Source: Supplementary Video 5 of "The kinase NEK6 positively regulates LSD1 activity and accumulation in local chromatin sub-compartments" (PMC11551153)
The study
The authors ask how the kinase NEK6 and the histone demethylase LSD1 are connected in mammalian cells, and whether phase separation plays a part in where the two proteins are found in the nucleus.

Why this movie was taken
It tests a protein in the Corelet system, in which blue light makes a 24-subunit ferritin core (NLS-iLID-EGFP-FTH1) bind SspB-mCherry fused to the protein of interest, bringing many copies together. Live human HEK293 cells were transiently transfected with both parts and imaged by confocal microscopy with continuous 488 nm light. Green should be the EGFP core and red the mCherry fusion, so yellow is overlap; the colours are inferred from the tags. The fusion is most likely full-length NEK6: videos 4 and 5 are listed as LSD1 and NEK6, but the numbering in the supplement is inconsistent, so catalytically inactive LSD1 K661A cannot be excluded. Single panel. The supplement states 0.25 s intervals over 20 s of blue light, which does not match the 37 frames in the file. No clock or scale bar is visible.

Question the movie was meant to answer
Does the distribution of the two labelled components change during blue light and, if so, how fast, where and in what form?

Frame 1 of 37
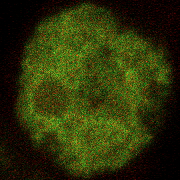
This is most likely a single HEK293 nucleus, loaded with a two-part switch for raising a protein's local valence. The ferritin cores (NLS-iLID-EGFP-FTH1) are large 24-subunit shells held in the nucleus by their localization signal. The partner is SspB-mCherry fused to the test protein, probably NEK6, though LSD1 K661A is not excluded. In the Corelet system, blue light unfolds iLID's Jα helix and exposes a peptide that SspB binds, so each core can gather up to 24 copies within seconds. If the fusion proteins also attract one another, the loaded cores can crosslink and condense; if they do not, the cores should stay dispersed even when fully loaded. The experiment probes that self-association.

At this point both components are dispersed through the nucleoplasm, with overlapping, grainy signal that is mostly photon noise and no discrete foci. The cores are depleted from several rounded interior regions, probably nucleoli, which would exclude particles this large. The mCherry fusion seems less depleted in one of these, suggesting that some of it enters without a core. Because the 488 nm imaging light also activates iLID, binding may already have begun, but no condensation is visible.

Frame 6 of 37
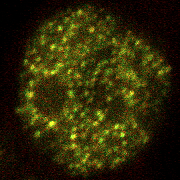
The loaded cores are now condensing: within five frames the evenly spread nucleoplasmic pool breaks up into dozens of small foci. Faint clumps appear by frame 2, distinct foci by frame 3 and about 80 by frame 6, sharpening largely in place, roughly 1 to 3 s in, depending on which stated timing is right. EGFP cores and the mCherry fusion concentrate together, as expected if iLID–SspB binding loads the cores and fusion–fusion contacts then crosslink them. Between frames 1 and 2 nuclear EGFP drops about 13% while mCherry rises about 5%; energy transfer as the fusion docks could do this, as could a fast EGFP bleaching step. The nucleoplasm between foci dims as it supplies material.

The nucleolus-like region is being emptied too. It starts nearly as rich in mCherry fusion as its surroundings, then loses more than a quarter of that signal by frame 6 while total nuclear mCherry does not fall and the rim outside it brightens, including strong foci. Fusion that could enter alone is probably captured by cores that stay largely outside. Known light-induced demixing of nucleolar NPM1 to the nucleolar border looks similar (PMC11230906).

Near-simultaneous onset suggests that activation pushed the whole pool past a threshold. Chromatin probably limits movement and merging. The appearance of foci alone does not show that they are liquid.

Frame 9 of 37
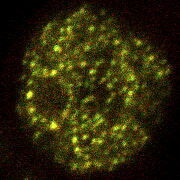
The system is shifting from forming condensates to growing them: existing foci become brighter and more compact, while the nucleoplasm between them keeps thinning. The foci bordering the large nucleolus-like region gain most, and another in the nucleoplasm nearby also strengthens. Most stay close to where they formed, shifting only slightly, so they probably grow mainly by capturing loaded cores and small clusters that diffuse in from their surroundings. EGFP cores and the mCherry fusion still rise together, as expected for co-assembly.

Some coalescence is possible. One focus below the nucleolus-like region is elongated in frame 8 and more compact in frame 9, and two faint neighbours nearer the nuclear centre become one short streak. Merging would explain both, but motion or passage through the focal plane could too, so liquid behaviour remains unproven. Uneven growth could reflect local supply or chromatin that leaves more room near nucleoli. The nucleolus-like interior still contains no foci.

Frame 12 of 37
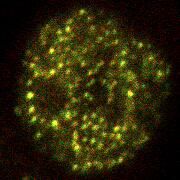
The condensates are now coarsening locally, with loose groups of small clusters giving way to fewer, stronger foci. On the side of the nucleus away from the large nucleolus-like region, several neighbouring foci are replaced by one bright focus with thinner nucleoplasm around it. Beside the nucleolus-like region, a diffuse patch stays spread out through frame 11, then tightens into a compact focus by frame 12. Cluster–cluster joining through fusion–fusion contacts, plus continued capture of loaded cores, would explain both, although movement through the focal plane could contribute.

Joining does not always lead to rounding. The short streak near the nuclear centre, which I read as a possible merger, now resolves into two spots, so it was probably not a completed fusion. Two foci below the nucleolus-like region instead appear linked in a chain. Chromatin may hold such neighbours apart, or their contacts may relax slowly. The large perinucleolar foci persist nearly in place, while one upper focus shifts and dims, possibly leaving focus.

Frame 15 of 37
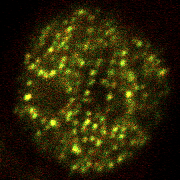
Neighbouring condensates are now being drawn together, and some contacts resolve into a single body. The chain below the large nucleolus-like region persists in frame 13, then shortens by frame 14 into one broad, bright focus, still slightly lobed in frame 15. A streak beside the smaller dark region near the nuclear centre likewise contracts into a compact spot. This supports coalescence with partial relaxation, as expected if fusion–fusion contacts can rearrange, though out-of-plane movement could also shorten a chain.

Other contacts stay unresolved. Two foci on the nucleolus-like border approach until they touch but remain separate lobes, foci on its opposite border gather into a beaded arc, and another border focus stretches into a short rod. Slow internal rearrangement or surrounding chromatin probably delays rounding. Chromatin and nucleolar surfaces may also channel foci into these rows.

The largest perinucleolar foci stay bright and nearly in place, and the nucleolus-like interior remains free of condensates.

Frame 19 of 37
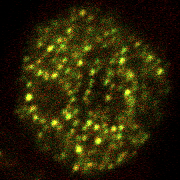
Condensates are now completing some fusions, the clearest sign so far of liquid-like behaviour. In the part of the nucleus away from the nucleolus-like regions, two neighbouring foci join into an irregular patch by frame 16, draw together over frames 17 and 18, and form one bright, compact body by frame 19; its length-to-width ratio falls from about 1.6 to 1.2. Their combined signal is roughly kept, which argues for merging rather than one partner leaving the plane. The lobed focus nearby also compacts, though it still looks two-lobed in frame 18. Contact followed by compaction suggests that fusion-protein contacts can break and re-form. Roundness itself is weak evidence, because the merged body is only slightly wider than ordinary foci and close to the smallest size the image resolves; two clusters packed tightly could look the same.

Contact does not guarantee fusion. The touching pair on the large nucleolus-like border separates into two distinct foci, and the beaded arc on its opposite side loosens without merging. These pairs were probably only adjacent, or were held apart by chromatin.

EGFP cores and the mCherry fusion remain together in the merged bodies. Many small foci persist, so coarsening is incomplete.

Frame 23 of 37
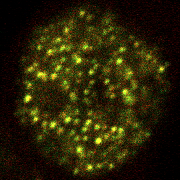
The condensates have moved from rapid assembly into slower coarsening: most foci keep their identity and neighbourhood, and their number hardly changes. The body formed by apparent fusion away from the nucleolus-like regions stays single and bright through frame 23, which strengthens the case for a genuine merger. Its lobed neighbour lengthens again in frames 20 and 21, compacts by frame 22, then shows a faint tail, so its earlier compaction was not final; it may be exchanging contacts with small clusters or tilting through the plane.

New contacts have mixed outcomes. On the border of the large nucleolus-like region, two foci still distinct in frame 22 join into an elongated body by frame 23, not yet rounded. Near the nuclear centre, another pair blurs together in frames 20 and 21, then separates. Encounters are therefore probably limited by slow motion through crowded chromatin, with fusion not guaranteed on contact; the foci keep wandering rather than jostling in fixed cages. EGFP cores and the mCherry fusion remain together, and nucleolus-like interiors stay free of bright foci.

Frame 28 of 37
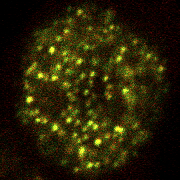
The condensates are still coarsening slowly, one local encounter at a time. The clearest case is in the lower nucleus: two foci, side by side but distinct through frame 26, touch in frame 27 and form one broad, bright body by frame 28. It is not yet round, so this is contact and probable early fusion. Nearby, another pair draws close but keeps two lobes, and the lobed focus below is still elongated, suggesting slow relaxation or a persistently attached cluster.

The elongated body I described above the large nucleolus-like region resolves again into a bright focus and a dimmer neighbour, so it was not a completed fusion. At the nuclear edge, two foci align into a short rod, possibly along peripheral chromatin.

The earlier fused body stays single and bright, while many small foci near the nuclear centre flicker without growing. Limited mobility in chromatin, together with a depleted surrounding pool, probably now sets the pace.

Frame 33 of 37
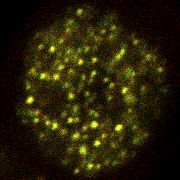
The condensates complete two more apparent fusions, the strongest support yet that they are partly liquid-like. The body that had just formed by contact is still elongated in frame 29, then becomes compact and nearly round by frame 31. The neighbouring pair that had kept two lobes joins in frame 29, forms one body by frame 30 and is round by frame 32. Both stay single afterward, so brief overlap is unlikely. The second pair nearly keeps its combined signal, as a merger should; the first body loses roughly a quarter by frame 33, so part of it may have left the plane, although detector saturation blurs this balance. Relaxation takes two to three frames, about 0.5 to 1.7 s across the two timings, implying that fusion-protein contacts can rearrange quickly while iLID still holds the cores loaded. The bodies are barely wider than their unmerged neighbours, so their roundness alone is weak evidence.

Relaxation is not uniform: in another part of the nucleus two foci join into a rod by frame 30 that persists through frame 33 without rounding, probably constrained by chromatin or only adhering. The rod at the nuclear edge loosens, so it was probably an alignment. Beside the large nucleolus-like region, a loose clump tightens into a lasting focus by frame 30, so local coarsening continues.

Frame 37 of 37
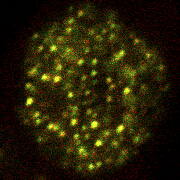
The condensates are still coarsening as the movie ends, with one more apparent fusion. On the border of the large nucleolus-like region, a bright focus and its small neighbour join into a short body in frame 34, compact by frame 35 and stay single through frame 37 with their combined signal kept. This again suggests that fusion-protein contacts can rearrange within about a second. The next pair along that border blurs into one broad body in frames 34 to 36, then shows two lobes again, so its contact was not a completed fusion. The rod in the opposite half of the nucleus also persists without rounding, and the once-lobed body away from the nucleolus-like regions, compact through frame 36, looks lobed and dimmer in the last frame only, loosening or tilting out of focus.

Overall, blue light converts a dispersed pool into co-assembled nuclear condensates within seconds, followed by slow, probably chromatin-limited coarsening. After allowing for bleaching, focus number stays near 80 to 90 from about frame 6 and falls to about 70 only at the end, so merging is a minor part of the response on this timescale. This supports valence-driven self-association with partly liquid behaviour. Attributing it to the test protein needs SspB-mCherry alone with the cores, and showing reversibility needs a dark period.

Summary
The Corelet system raises a protein's local valence: blue light exposes the iLID peptide on nuclear EGFP-ferritin cores, and each core can then bind up to 24 SspB-mCherry fusions. If those fusions, probably NEK6, also attract one another, loaded cores can crosslink and condense. Timing is uncertain: frame 37 falls at 9 s with 0.25 s intervals, or at 20 s if the file spans the whole exposure.

In this nucleus both components began dispersed. Clumps appeared by frame 2, distinct foci by frame 3 (0.5 or 1.1 s), and about 80 by frame 6 (1.3 or 2.8 s). Meanwhile the large nucleolus-like interior lost more than a quarter of its mCherry fusion as foci gathered along its rim. Through frame 9 (2 or 4.4 s) the foci brightened as the pool between them thinned, consistent with capture of diffusing cores. Slower coarsening followed: some touching condensates apparently fused, notably in frames 16–19 (3.8–4.5 or 8.3–10 s) and 26–32 (6.3–7.8 or 14–17 s), while others separated or stayed as rods. Allowing for bleaching, focus number stayed near 80 to 90 and fell to about 70 only by frame 37, so most later change was strengthening of existing foci.

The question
Yes, the distribution changes. Both components shift from dispersed (frame 1) to shared nuclear foci (frames 2–6) within about 1–3 s, nearly simultaneously across the nucleoplasm and often bordering nucleolus-like regions. Form, place and speed are clear, apart from the twofold timing uncertainty. Apparent fusions (frames 16–19, 26–32 and 34–35) mostly keep the partners' combined signal and support partly liquid behaviour. One optical plane, bodies close to the resolution limit and many failed contacts leave this only partly answered.

The fusion's identity is not shown directly. Round, separate foci resemble the companion movies labelled NEK6, whereas Supplementary Video 4, probably LSD1, forms an irregular patchwork under the same light. That favours NEK6 here and suggests that the partner shapes the condensate, although expression was not matched. SspB-mCherry alone with the cores is still needed. Companion LSD1 movies show the clustered signal dispersing after blue light ends; this movie has no dark period. Activated cells overexpressing both parts cannot show that endogenous protein phase-separates.

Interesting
1. The brightest, most stable foci include several along the large nucleolus-like border (frames 9–37). Perinucleolar chromatin may anchor them, excluded cores may accumulate there, or cores at the border may catch fusion leaving the interior. The position is clear, the cause uncertain. Nucleolar and heterochromatin markers, with focus positions compared against randomized ones across many nuclei, would test this.

2. Contact outcomes differ within one nucleus: some pairs become compact within two or three frames, while one rod, formed around frames 29–30, persists to frame 37. Chromatin may restrain some condensates, or their material state may vary. I am moderately confident in the difference. Fast volumetric imaging with a DNA label, chromatin decompaction and FRAP of individual foci could separate these.

3. Blue light appears to draw the fusion out of the nucleolus-like interior. There mCherry starts at nearly 90% of the surrounding level, cores at about 70%; by frame 6 the interior mCherry has fallen by more than a quarter while nuclear mCherry has not fallen and the rim brightens. Light-induced Corelet loading likewise demixes NPM1 from nucleoli to their periphery (PMC11230906). Confidence is moderate, because bleed-through and out-of-focus light could contribute. Single-label controls, a nucleolar marker and a range of fusion-to-core ratios would test it.

